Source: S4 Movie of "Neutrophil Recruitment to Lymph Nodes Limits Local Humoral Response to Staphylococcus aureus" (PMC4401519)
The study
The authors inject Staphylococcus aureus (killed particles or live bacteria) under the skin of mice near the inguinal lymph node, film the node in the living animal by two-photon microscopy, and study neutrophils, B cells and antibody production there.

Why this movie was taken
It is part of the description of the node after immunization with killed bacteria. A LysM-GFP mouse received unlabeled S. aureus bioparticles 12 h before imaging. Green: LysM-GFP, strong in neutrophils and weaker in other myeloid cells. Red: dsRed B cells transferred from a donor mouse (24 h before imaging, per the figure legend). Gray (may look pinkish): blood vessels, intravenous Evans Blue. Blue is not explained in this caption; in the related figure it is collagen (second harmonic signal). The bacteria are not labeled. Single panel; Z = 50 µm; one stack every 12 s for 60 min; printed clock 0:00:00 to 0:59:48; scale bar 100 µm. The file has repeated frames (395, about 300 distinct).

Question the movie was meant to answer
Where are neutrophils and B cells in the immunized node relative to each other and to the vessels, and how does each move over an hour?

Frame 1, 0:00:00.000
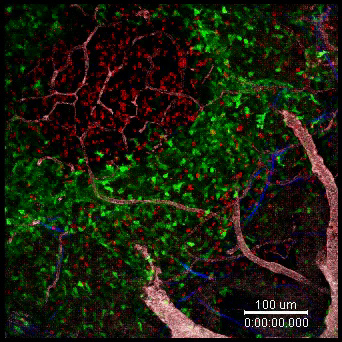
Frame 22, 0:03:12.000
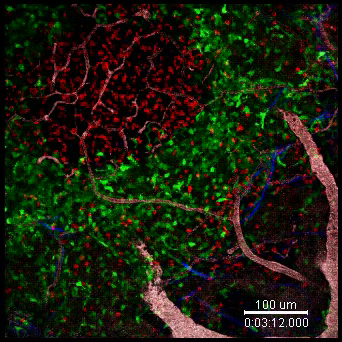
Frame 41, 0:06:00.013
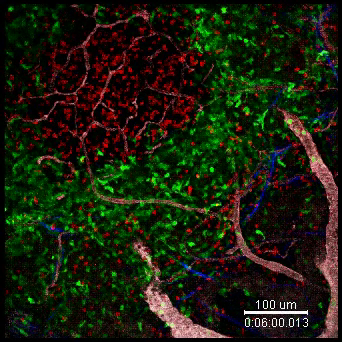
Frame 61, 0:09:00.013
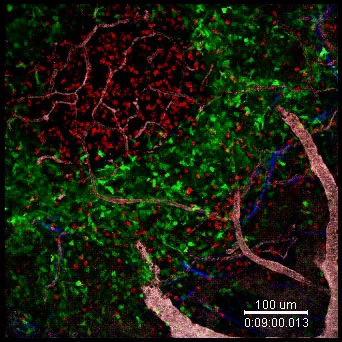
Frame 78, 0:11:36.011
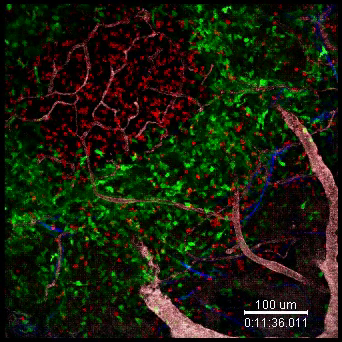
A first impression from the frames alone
A lasting B-cell gathering marks the place where myeloid crawlers get on the vessel. Frames: dsRed cells stay plentiful here all hour, thickening at about 0:35:12 and 0:46:24 and loosening between. The tissue crawlers join the vessel at or near this site, overlapping dsRed signal on the way. Known: B cells enter nodes through high endothelial venules and may pause around them. Inference: this may be a shared perivenular niche or an entry point where newly arrived B cells meet myeloid cells before reaching the follicle.

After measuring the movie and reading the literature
B cells cluster around a lymph-node vessel fork
In one immunized mouse lymph node, B cells stayed dense around one fork of small blood vessels for an hour, but none of three bright myeloid cells seen starting to crawl along a branch did so inside the dense core, and no extra closeness between the two cell types was measured there.

B cells reach a lymph node through high endothelial venules and linger outside them. The first reader saw B cells gather at a vessel fork and suggested a shared niche or entry point where myeloid cells also board the vessel. The gathering holds up; the niche does not.

What speaks against the niche comes first. Three bright GFP cells were seen starting to crawl along the linking vessel, about 55, 80-85 and 75 um from the fork. None of the three was in the dense B-cell core, the first 50 um. One started in the thinner shoulder, one at its end beside a dsRed cell, and one beyond it. A crawler also left the vessel near there. Across the hour, B cells at the fork were no nearer to bright GFP than time-shifted or random positions predict. This test has limits: it finds a planted 10% excess but not 5%, and it is also null in S5, where the authors circle true contacts. Rare contacts are therefore not excluded. There was no net outward movement of B cells, though broken tracks make that test weak.

The gathering itself is solid for this one fork. About five dsRed peaks are detected there at any moment, a density like the follicle's and six times the outside median. It ranks above 99% of equal discs in all three thirds of the hour, with two detectors. Planted cells are recovered almost everywhere along the vessel, so the fall beyond 75 um is not lost detection. The cells move at 3.9 um/min, a little below the follicle. The two named thickenings are ordinary fluctuation.

The best account is an ordinary perivascular B-cell concentration, probably at an HEV branch, next to a vessel that a few myeloid cells use as a track. HEV and neutrophil identity, position inside or outside the vessel, and B-cell arrival are untested, and a deeper follicle projected through 50 um remains possible. Other movies show perivascular B cells, but a measured gradient appears in only one of three.

The source paper already describes B cells moving along outer vessel walls and meeting neutrophils there (Figs 2E, 4G, S2D). Choe et al. describe localized B-cell crossing sites at HEVs. What remains is a small descriptive detail, where three cells boarded one vessel. Depth stacks with PNAd, LYVE-1 and Ly6G labels would be the deciding test.

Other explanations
1) Cap of another follicle or a B-cell corridor projected onto the fork, about 14%. For: density equals the follicle's, the hotspot runs on along the curved vessel and toward the collagen branch. Against: the maximum follows the vessel arms and GFP cells are intermixed. Needs z.
2) Shared niche, or B cells guiding boarding, about 4%. For: 1 of 3 boarders was beside a dsRed cell. Against: 0 of 3 in the core; closeness at chance, though an excess of 5% or less, or rare true contacts, would be missed.
3) B cells waiting to exit by a nearby lymphatic, about 4%. For: no outward flow. No lymphatic label.
4) Artefact (Evans Blue speckle, drift, green suppression), about 3%. Against: vessel mask, two detectors, synthetic recall, trackable cells.

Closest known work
Nearest: the source, PMC4401519 (opened): perivascular B cells with neutrophils, same node and time after immunization.
PMC9715433, Choe 2021 (passages opened): intravital popliteal node; T and B cells cross HEV walls at hot spots after crawling in a perivascular channel, favouring FRCs covered by CD11c+ DCs. Same: localized B-cell sites at vessels, with myeloid cells. Differs: 3D and FRC label, DCs not GFP-high crawlers, crossing events not an accumulation at a fork. It cites Park et al. (B cells flattened on the abluminal HEV side) and Boscacci et al. (perivascular trapping); not opened.
PMC6754587 (passages opened): neutrophils enter resting nodes via HEVs and lie mostly in interstitium; the passages read show no B-cell gathering or boarding.
PMC3234668, Mionnet 2011: not available.
Left as new: only the placing of three boardings and one departure around the outer part of one gathering.

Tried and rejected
Sparse-green bias and lost detection (second detector and synthetic recall). Speckle and drift. Named thickening times. Extra GFP-dsRed closeness (insensitive below about 10%, and null in S5 where contacts exist). B-cell source at the fork (weak). General vessel gradient (1 of 3 movies). The automatic scale-bar reading of a check was wrong and replaced. Eight searches surfaced no report of myeloid boarding at a B-cell gathering.

